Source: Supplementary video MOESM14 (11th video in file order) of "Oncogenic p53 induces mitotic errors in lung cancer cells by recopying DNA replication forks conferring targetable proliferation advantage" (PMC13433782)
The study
The authors compare human lung cancer cells that carry mutant p53 with matched cells in which p53 is depleted by shRNA, and examine DNA replication, cell division and the response to inhibitors of the checkpoint kinases Chk1 and ATM.

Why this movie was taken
It is the vehicle (DMSO) control for p53-depleted (shp53) H1975 cells, in a set where shp53 and mock-depleted cells receive DMSO, a Chk1 inhibitor (MK8776), an ATM inhibitor (KU-60019) or both. Cells stably express GFP-tagged histone H2B (green), which marks chromatin. Left panel: green fluorescence; right panel: apparently the same field with green over a grey transmitted-light image. A green arrow marks one cell; its meaning is not explained. The legend for this experiment gives 24 h of treatment, then imaging every 5 min (the methods also mention 3 min for some recordings). No clock or scale bar is visible in the frames supplied.

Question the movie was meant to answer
How do p53-depleted cells behave over time without inhibitor, in interphase and in any division, and do any die?

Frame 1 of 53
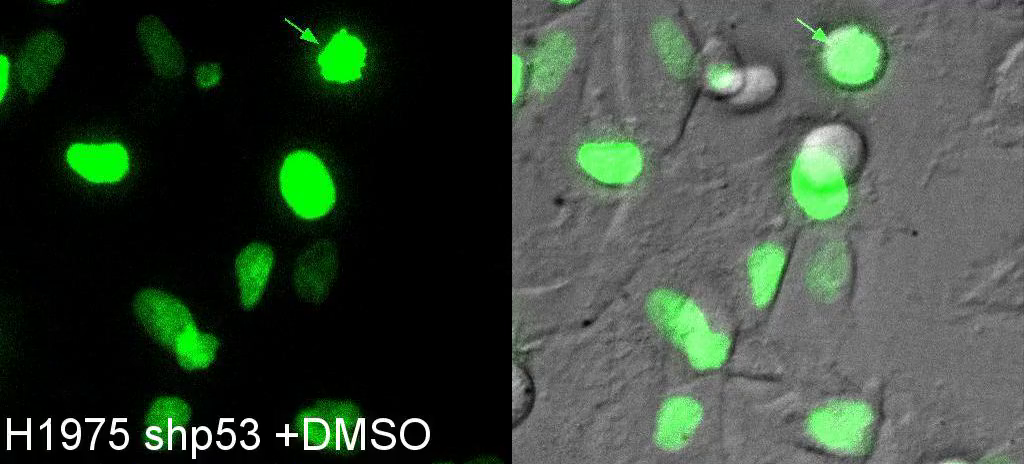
These are H1975 lung cancer cells, whose p53 is mutant (R273H in other work), so the shRNA removes the mutant protein rather than a working wild-type guardian. H2B-GFP is built into nucleosomes, so it reports chromatin: smooth ovals in interphase, condensed chromosomes in mitosis, shrunken or fragmented masses in death. Chk1 and ATM normally restrain mitotic entry when replication is stalled or DNA is broken. With only DMSO here, both kinases should remain available, and the film sets the baseline for division and survival against which the inhibitors are judged.

Most cells are in interphase, spread flat with smooth oval or bean-shaped nuclei. Their very different brightness probably reflects unequal H2B-GFP expression, and the brightest are saturated, hiding chromatin texture. The arrowed cell has rounded up, and its chromatin forms a compact mass with a knobby edge, as expected of condensed chromosomes in prometaphase, not yet aligned into a plate seen edge-on. Early apoptosis could also round a cell, but the chromatin is not broken into separate balls. Near the top, a small compact chromatin body lies with rounded, refractile material, possibly a dying cell or its remains; one frame cannot settle when that happened. The arrowed cell's next step, alignment and separation or arrest, is the test.

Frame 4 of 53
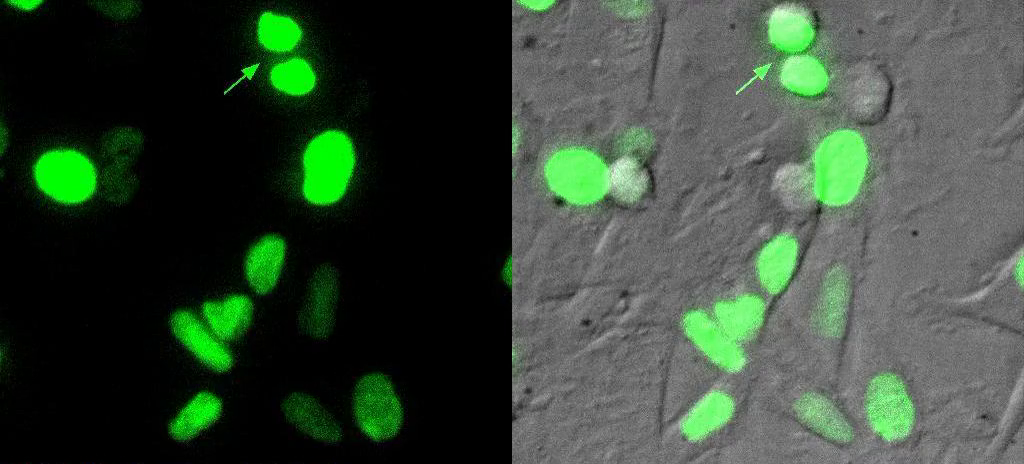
The arrowed p53-depleted cell completes chromosome segregation. Its chromatin is still one condensed, ragged mass with gaps at one edge in frame 2, then two separate masses in frame 3. In frame 4 these are compact, smooth ovals in two small, still-rounded daughters, so this is telophase or very early G1. The spindle checkpoint was evidently satisfied, letting APC/C release cohesin and lower cyclin B-Cdk1 activity. This settles the earlier doubt: the cell was mitotic, not apoptotic. No bridge is visible, although saturation could hide a thin one, and the metaphase plate was not caught.

A neighbour with barely detectable H2B-GFP divides at the same time. The sphere lying over the large bright nucleus becomes two touching spheres in frame 2, its halves bleb in frame 3, and they move apart and flatten in frame 4, as cortical tension relaxes after cytokinesis. Two cells finishing division within so few frames suggest an interval longer than 5 min.

The small chromatin body I suspected was dying becomes larger and dimmer, then lies as two faint lobes or nuclei beside a rounded cell. That weakens the death reading; decondensation after division is possible, as is a change of focus. The other labelled nuclei remain in interphase.

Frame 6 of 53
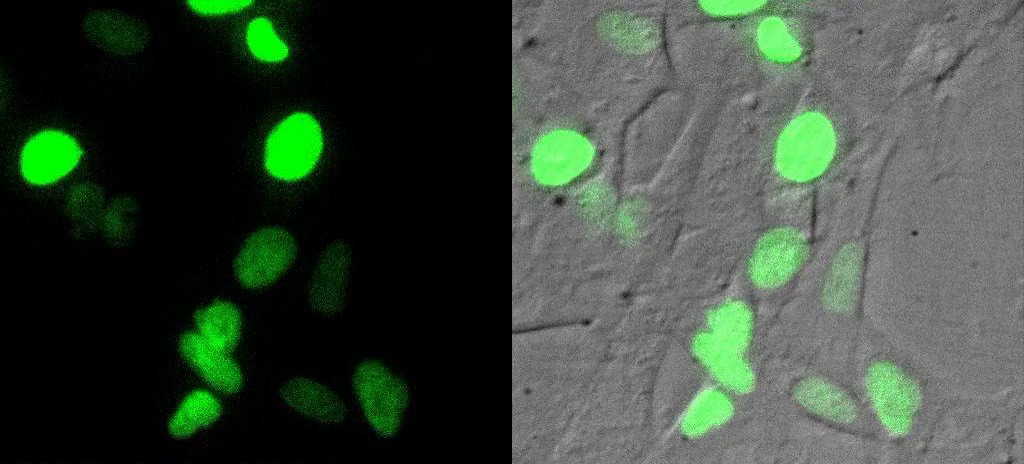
The arrowed cell's daughters are leaving mitosis and re-entering interphase. In frame 5 both chromatin masses are intact, one of them bean-shaped, and by frame 6 the one still in view lies in a flatter cell. The notch fits an early G1 nucleus re-forming around the centrosome side, though saturation hides how far the chromatin has decondensed. The other daughter probably migrated out at the upper edge, so its fate is unknown. Specks on the substrate stay put while nuclei shift, so the cells really are crawling.

Beside the bright nucleus at the left, the refractile rounded cell is no longer seen in frame 6, where two faint, lobed nuclei lie apart in a flatter area. Respreading after division would explain this, as would one cell with two nuclei; a detached dying cell is not excluded. A mid-field nucleus broadens and dims, probably by flattening. No labelled cell enters mitosis or fragments its chromatin.

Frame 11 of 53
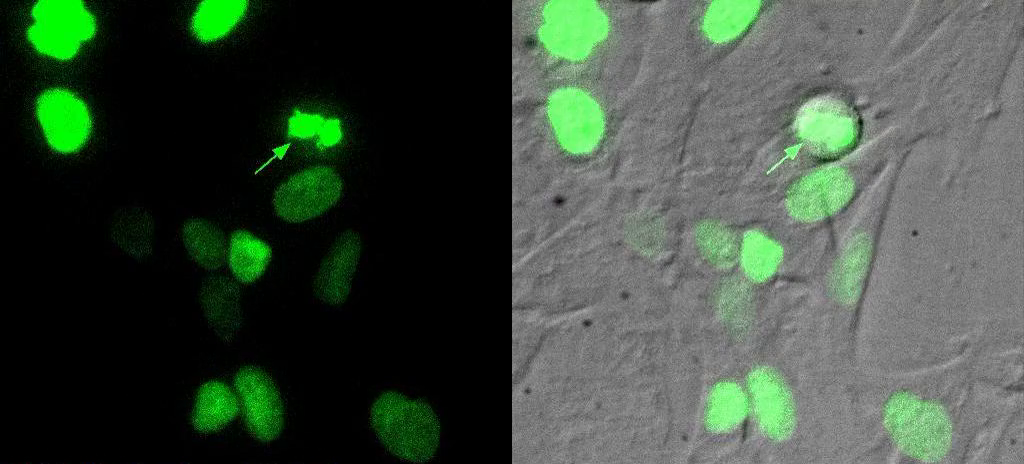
A second p53-depleted cell enters mitosis. The newly arrowed cell kept a large, smooth nucleus through frame 9 and was only slightly notched in frame 10; by frame 11 it is rounded, with its chromatin drawn into a ragged, two-lobed clump. This fits prometaphase after envelope breakdown, driven by cyclin B-Cdk1, which condenses chromosomes while cortical tension rounds the cell. Saturation probably hid prophase. The gap between the lobes could be uneven congression or an early split; the next frames should tell. Chk1 and ATM evidently did not hold this cell in G2.

The two faint nuclei steadily separate through frame 9, one reaching the central cluster, so they belong to two cells, which favours division over the binucleate reading. The first division's remaining daughter stays small: its nucleus covers only about a tenth more area in frame 10 than in frame 6. It goes from notched to heart-shaped to dumbbell-shaped beside a larger, separate nucleus before reaching the upper edge. Slow G1 expansion in a cell that has barely respread, or folding against its neighbour, could explain this; a damaged nucleus is also possible. A bright nucleus at the upper edge is scalloped, which may reflect an earlier faulty mitosis or simply overlapping nuclei. No labelled cell fragments its chromatin.

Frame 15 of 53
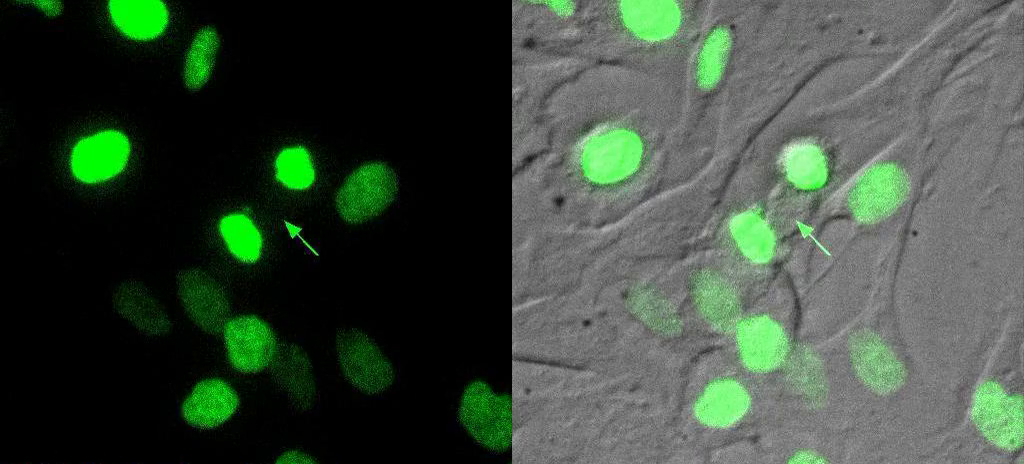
The second p53-depleted cell completes a bipolar division. Its chromosomes form a narrow plate in frame 12, so the gap seen earlier was incomplete congression, not an early split. By frame 13 two rounded daughters hold separate chromatin masses. Anaphase and most furrow ingression therefore fit within one frame gap, as expected once the spindle checkpoint releases APC/C and separase cuts cohesin. One mass curves into a crescent in frame 14, as telophase chromatin often does around a spindle pole. By frame 15 both nuclei are smooth and larger, one daughter has spread while its sister stays rounder, and they crawl apart.

No thick bridge is visible. A faint speck beside the daughters in frame 14, and a tiny bud on one nucleus in frame 15, could be lagging DNA or a micronucleus, but both are near background.

At the upper edge, a compact, notched chromatin body in a refractile cell becomes a smooth, elongated nucleus, probably a daughter finishing mitosis, although its division was not seen. No labelled cell visibly dies.

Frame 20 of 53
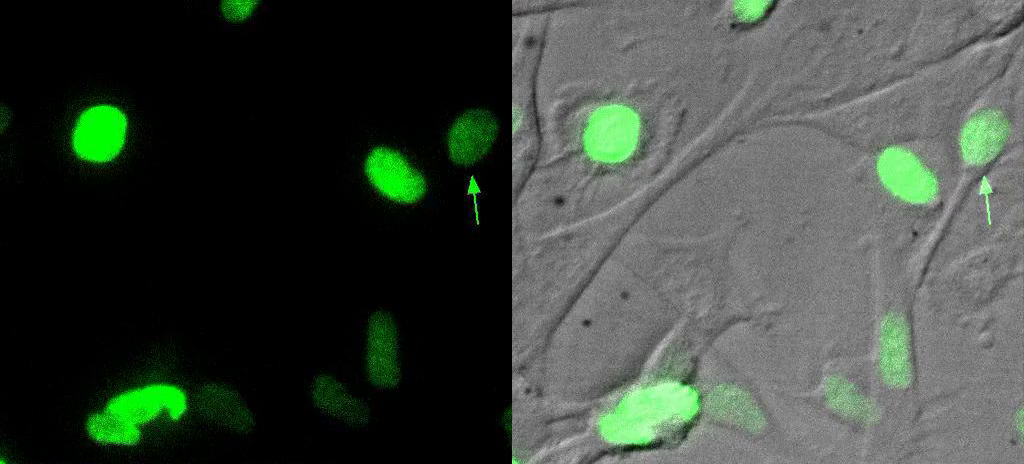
The second division's two p53-depleted daughters both survive into early G1 but respread at different speeds. The slower sister stays small and refractile through frame 18, its chromatin notched, then briefly two-lobed, then round. By frame 20 it has flattened and its nucleus is a larger, smooth oval. That recovery argues against apoptosis and fits chromatin decondensation, nuclear import and renewed adhesion after Cdk1 activity falls. Saturation exaggerates the compactness, so the timing of decondensation is unclear.

The other sister crawls into the lower cluster, where its nucleus becomes bean-shaped, then crescent-like, and finally merges with neighbours into a hooked outline. This is probably a soft nucleus squeezed among crowded, overlapping cells; a misshapen G1 nucleus remains possible, and the overlap hides its identity. The suspected bud does not persist, weakening the micronucleus reading.

The newly arrowed dim cell bends and narrows as it crawls but is a smooth interphase oval in frame 20, with no sign of mitotic entry yet. No labelled cell visibly fragments its chromatin.

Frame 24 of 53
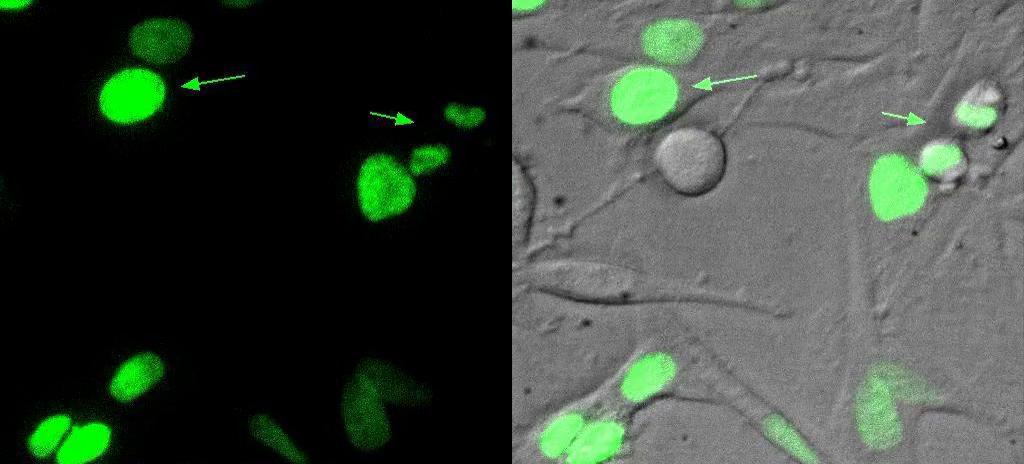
The dim arrowed p53-depleted cell goes from smooth interphase nucleus to two daughters in three frame gaps. In frame 21 its chromatin is a clumped horseshoe in a rounding cell; in frame 22 the chromosomes form an open, ring-like array, typical of prometaphase around the forming spindle. By frame 23 two round daughters hold compact crescent or ring-shaped chromatin, and by frame 24 these masses are broader and dimmer, as early decondensation would produce. Weak H2B-GFP leaves this chromatin unsaturated, so the absence of a visible bridge means more here. Three 5-min gaps would be very short for all this, again suggesting longer spacing.

A spindle-shaped cell without detectable H2B-GFP thickens, then becomes a smooth sphere with retraction fibres, probably rounding for mitosis, though its chromatin is unseen. The newly arrowed bright cell beside it is still in interphase.

The hooked outline below resolves into separate smooth ovals, favouring crowding over a misshapen G1 nucleus. No labelled cell visibly dies.

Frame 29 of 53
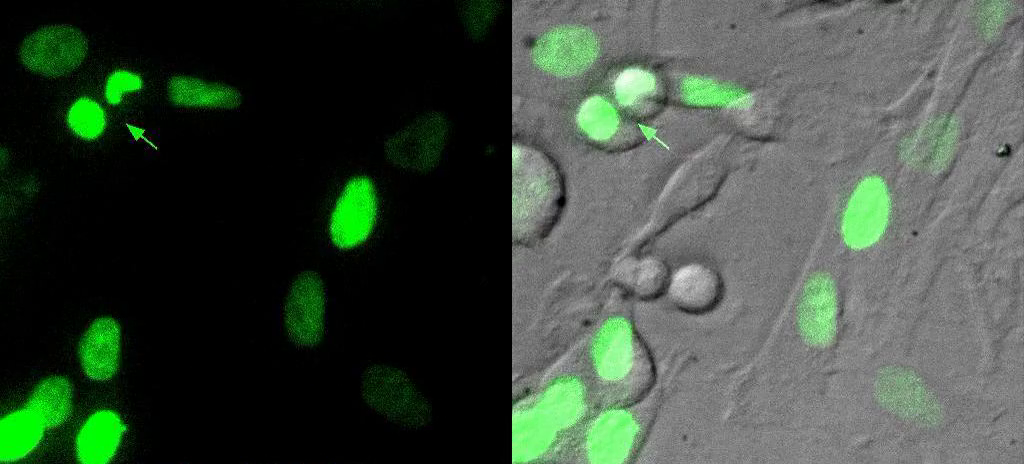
The bright arrowed p53-depleted cell completes a bipolar division after a longer condensed phase than the previous one. Its chromosomes form a ragged prometaphase ring in frame 25, draw together in frame 26, and in frame 27 are a narrower mass with an arm still projecting. By frame 28 two daughters hold separate masses. Probably the spindle checkpoint held anaphase while that chromosome attached. A tiny tag on one daughter could be a trailing arm, but it is gone by frame 29, when that nucleus is round and its sister remains a crescent. No bridge shows, within saturation.

The unlabelled sphere was indeed mitotic: it cleaves in frame 26, then its halves bleb and respread. A second unlabelled cell rounds, blebs violently in frame 28, then appears as smooth spheres, favouring cytokinesis over apoptosis, though its chromatin is unseen.

The third division's daughters flatten into larger, dimmer G1-like nuclei. A tiny bud recurs on a bright lower nucleus, reopening the micronucleus or bleb question.

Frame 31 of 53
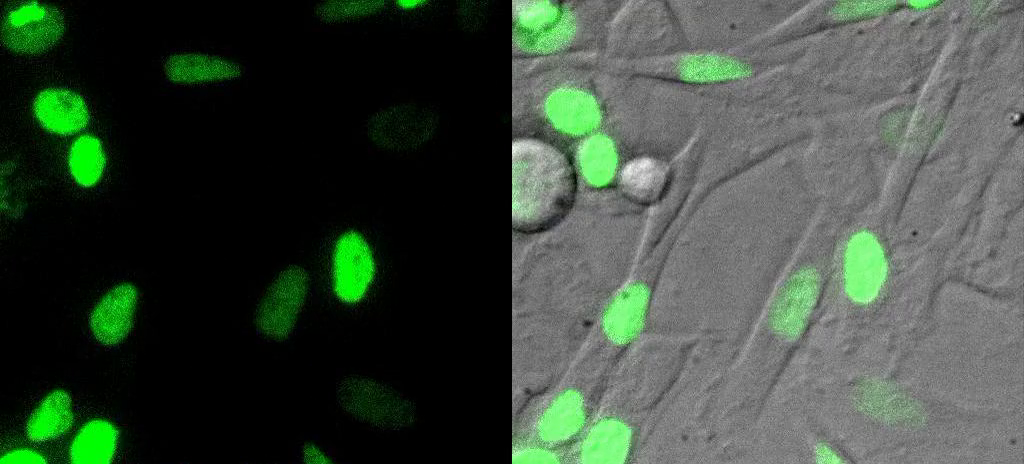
The fourth division's daughters both enter early G1. The crescent sister has become round by frame 30, and by frame 31 both nuclei are smooth ovals in flatter cells. The larger now shows dimmer patches inside, probably nucleoli re-forming as its chromatin decondenses, while its sister stays smaller and brighter. The late chromosome therefore left no visible fragment or bridge, and both daughters survive so far.

Another division may be under way at the upper left edge, where a bright, bar-like chromatin mass lies in a rounded, refractile cell over a dim interphase nucleus. A metaphase plate is plausible, but one frame cannot exclude a compact apoptotic body.

A weakly labelled cell at the left edge has stayed spherical since at least frame 28. It is about 1.4 times as wide as the arrowed mitotic cells, and its faint H2B-GFP forms an irregular, lobed patch instead of a smooth oval. A large, perhaps polyploid cell delayed in mitosis would fit, as would a rounded interphase or dying cell. It has already stayed round longer than the arrowed cells took to segregate.

The unlabelled spheres draw together as a cleft, refractile body in frame 30, leaving one small sphere beside stretched processes in frame 31. One daughter may have respread, but death of the other remains possible. The tiny bud below is no longer distinct in frame 31, weakening the micronucleus reading.

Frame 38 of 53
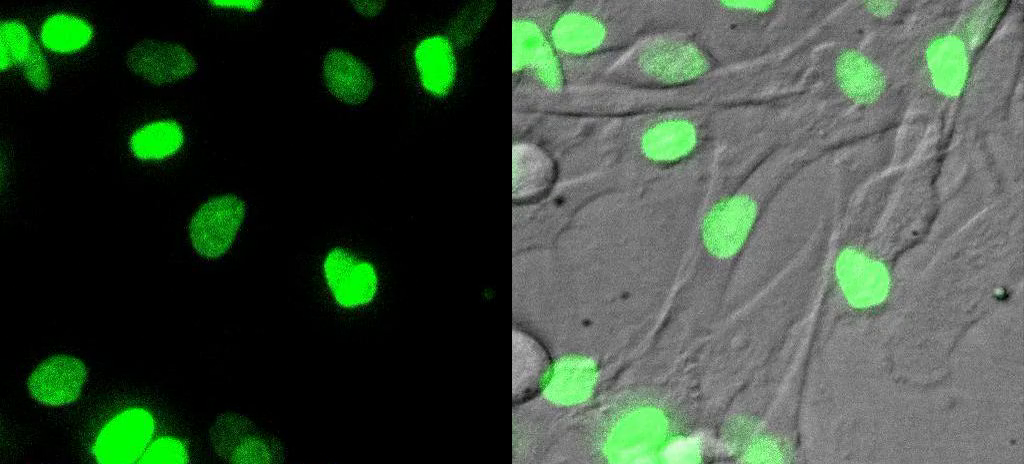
Most p53-depleted cells remain in interphase, while one small labelled cell is a candidate for late division or early death. It is a refractile sphere in frame 32, about three-quarters as wide as the arrowed mitotic cells, with its chromatin packed into a compact patch. By frame 33 this is an irregular bar against one side. In frame 34 the chromatin is broader and dimmer with a pale cleft, and in frame 35 the cell, still round, is leaving at the lower edge. A fresh daughter decondensing its chromatin fits the size and this change; a small cell's plate tilting toward view or early apoptosis remains possible, but no fragmentation is visible.

The large, weakly labelled sphere at the left edge stays round through frame 34 without visibly cleaving, then leaves view or flattens. This strengthens the idea of a delayed mitosis, though its chromatin cannot be followed. Smaller rounded cells appear at that edge later. The unlabelled sphere beside the fourth division's daughters is gone by frame 32 with no debris, so respreading is likelier than death. A rounded, bright cell at the upper edge in frames 32 and 33 could be the suspected plate, but its identity is uncertain.

The bright mid-field nucleus, a smooth oval through frame 36, becomes notched, then two-lobed by frame 38. Without clear rounding, folding during migration or an overlapping neighbour is as likely as early mitosis. The smaller fourth-division daughter survives, changing shape as it crawls. The tiny bud on a lower nucleus reappears in frames 36 and 37, reopening the micronucleus or bleb question.

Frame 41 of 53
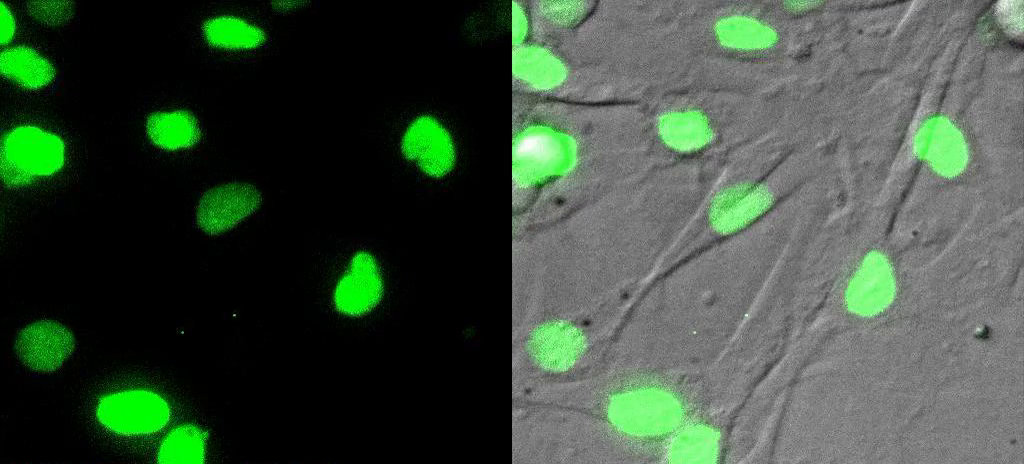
Most of these p53-depleted cells stay in interphase, and the lobed mid-field nucleus turns out not to be entering mitosis. It is a smooth oval in frames 39 and 40, then puts out a rounded knob by frame 41, while its cell stays spread and no chromosome clump forms. Its neighbour toward the upper right similarly bends into a kidney shape. Such reversible changes probably reflect cytoskeletal forces on soft nuclei during crawling, although a fixed lamina defect or an overlapping nucleus could contribute to the knob.

A smaller nucleus near the centre becomes angular and knobby in frames 40 and 41, with a brighter core. Folding or early chromatin condensation could each produce this, and the cell has not clearly rounded.

At the left edge, a refractile, rounded cell with a large, lobed, saturated chromatin mass comes into view in frame 41. It could be mitotic, dying or lying over another nucleus. The tiny bud below shows again in frame 41, keeping the micronucleus question open. No labelled cell visibly divides or fragments.

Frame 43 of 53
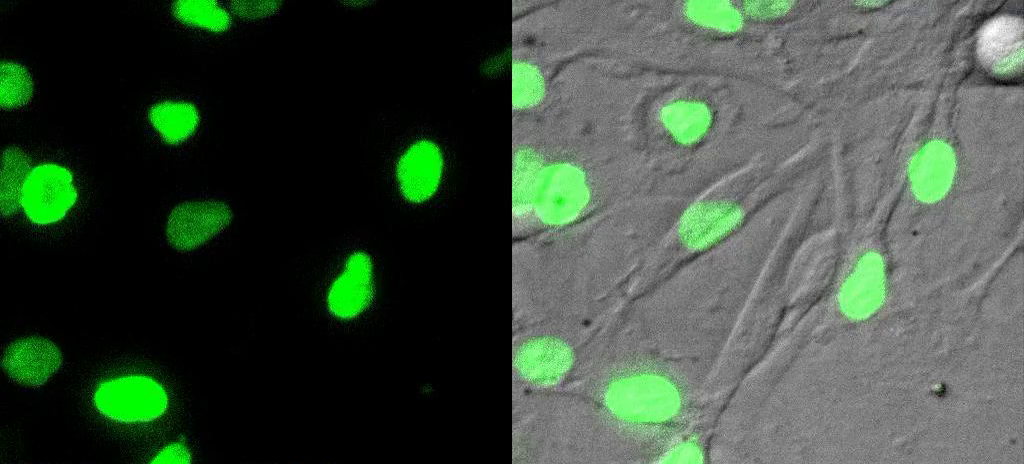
The p53-depleted cells mostly remain in interphase, and none visibly divides or fragments its chromatin. At the left edge, the refractile sphere and the bright nucleus are probably separate cells that overlapped in frame 41: by frame 42 the sphere lies over a dimmer neighbouring nucleus. The bright chromatin then shows a paler centre and scalloped rim in frame 43. A prometaphase ring seen along the spindle axis would look like this, but so would an interphase nucleus with a large nucleolus, and its cell is not obviously rounded.

The angular central nucleus becomes a smooth-edged triangle in a flat, well-spread cell, which weakens the early-condensation reading. The kidney-shaped nucleus recovers an oval outline, supporting reversible deformation. The mid-field knob smooths into a pear shape, then returns, so a locally weak lamina remains possible.

At the upper right edge, a rounded cell overlaps a faint H2B-GFP patch, perhaps its own mitotic or dying chromatin, perhaps a neighbour's nucleus.

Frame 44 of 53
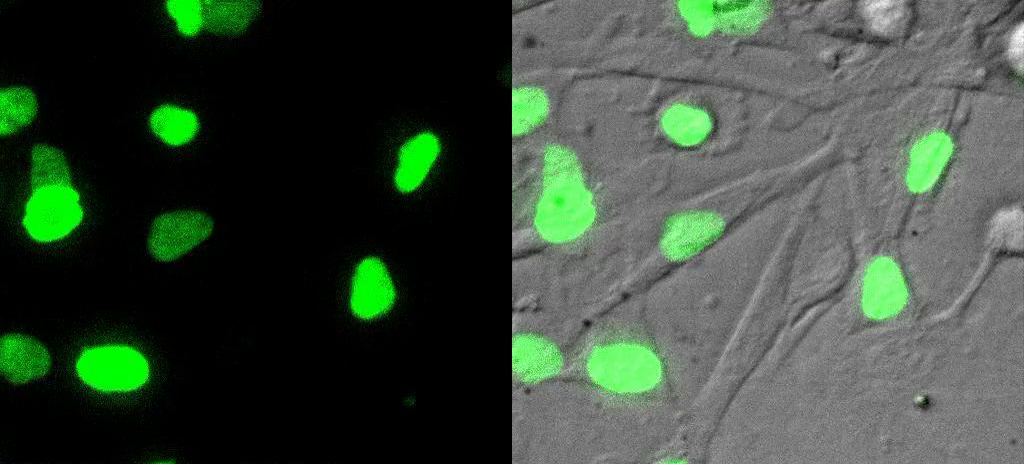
The p53-depleted cells remain in interphase, and the possible prometaphase cell at the left edge now looks more like an interphase cell. Its bright H2B-GFP mass keeps much the same size, and the paler centre shrinks to a small spot instead of opening into a ring or collapsing into a plate. The cell does not round up, so a nucleolus is the likelier cause, although saturation and the neighbour's nucleus, now overlapping it from above, still obscure the scalloped rim.

The mid-field nucleus loses its knob and becomes a smooth egg, which weakens the fixed-lamina-defect idea and again favours a soft nucleus deformed by crawling. Its upper-right neighbour narrows, probably for the same reason.

At the right, a rounded cell without detectable H2B-GFP trails a long process, and two more rounded cells lie near the upper edge. Migration, mitotic rounding or loss of adhesion could each explain them, and their chromatin is unseen. The nucleus with the tiny bud has almost left view, so the micronucleus question stays open.

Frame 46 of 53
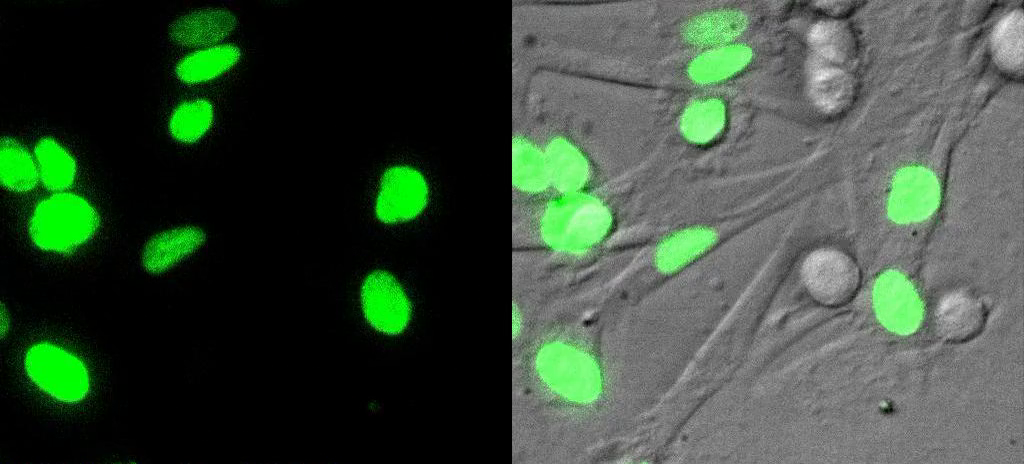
The labelled p53-depleted cells stay in interphase, while several cells without detectable H2B-GFP round up. Near the centre right, a spread, spindle-shaped cell becomes a smooth sphere by frame 45 and remains so, as expected if Cdk1-driven cortical tension and loss of adhesion precede division. The cell that trailed a long process also becomes a sphere, but its edge is uneven by frame 46; mitotic blebbing or early death could cause that. Near the upper edge, two touching spheres could be new daughters or neighbours. None of these cells' chromatin is visible.

The bright left-edge mass now looks like overlapping nuclei: a neighbour projects beside it in frame 45, and a smaller oval is outlined within it in frame 46, further weakening prometaphase. At the top, a knobby nucleus becomes a bean in a refractile cell, then a smooth oval in a flatter one. Respreading after an unseen division is possible, as is reversible folding. The narrowed right-hand nucleus broadens again, supporting elastic deformation. No labelled chromatin fragments.

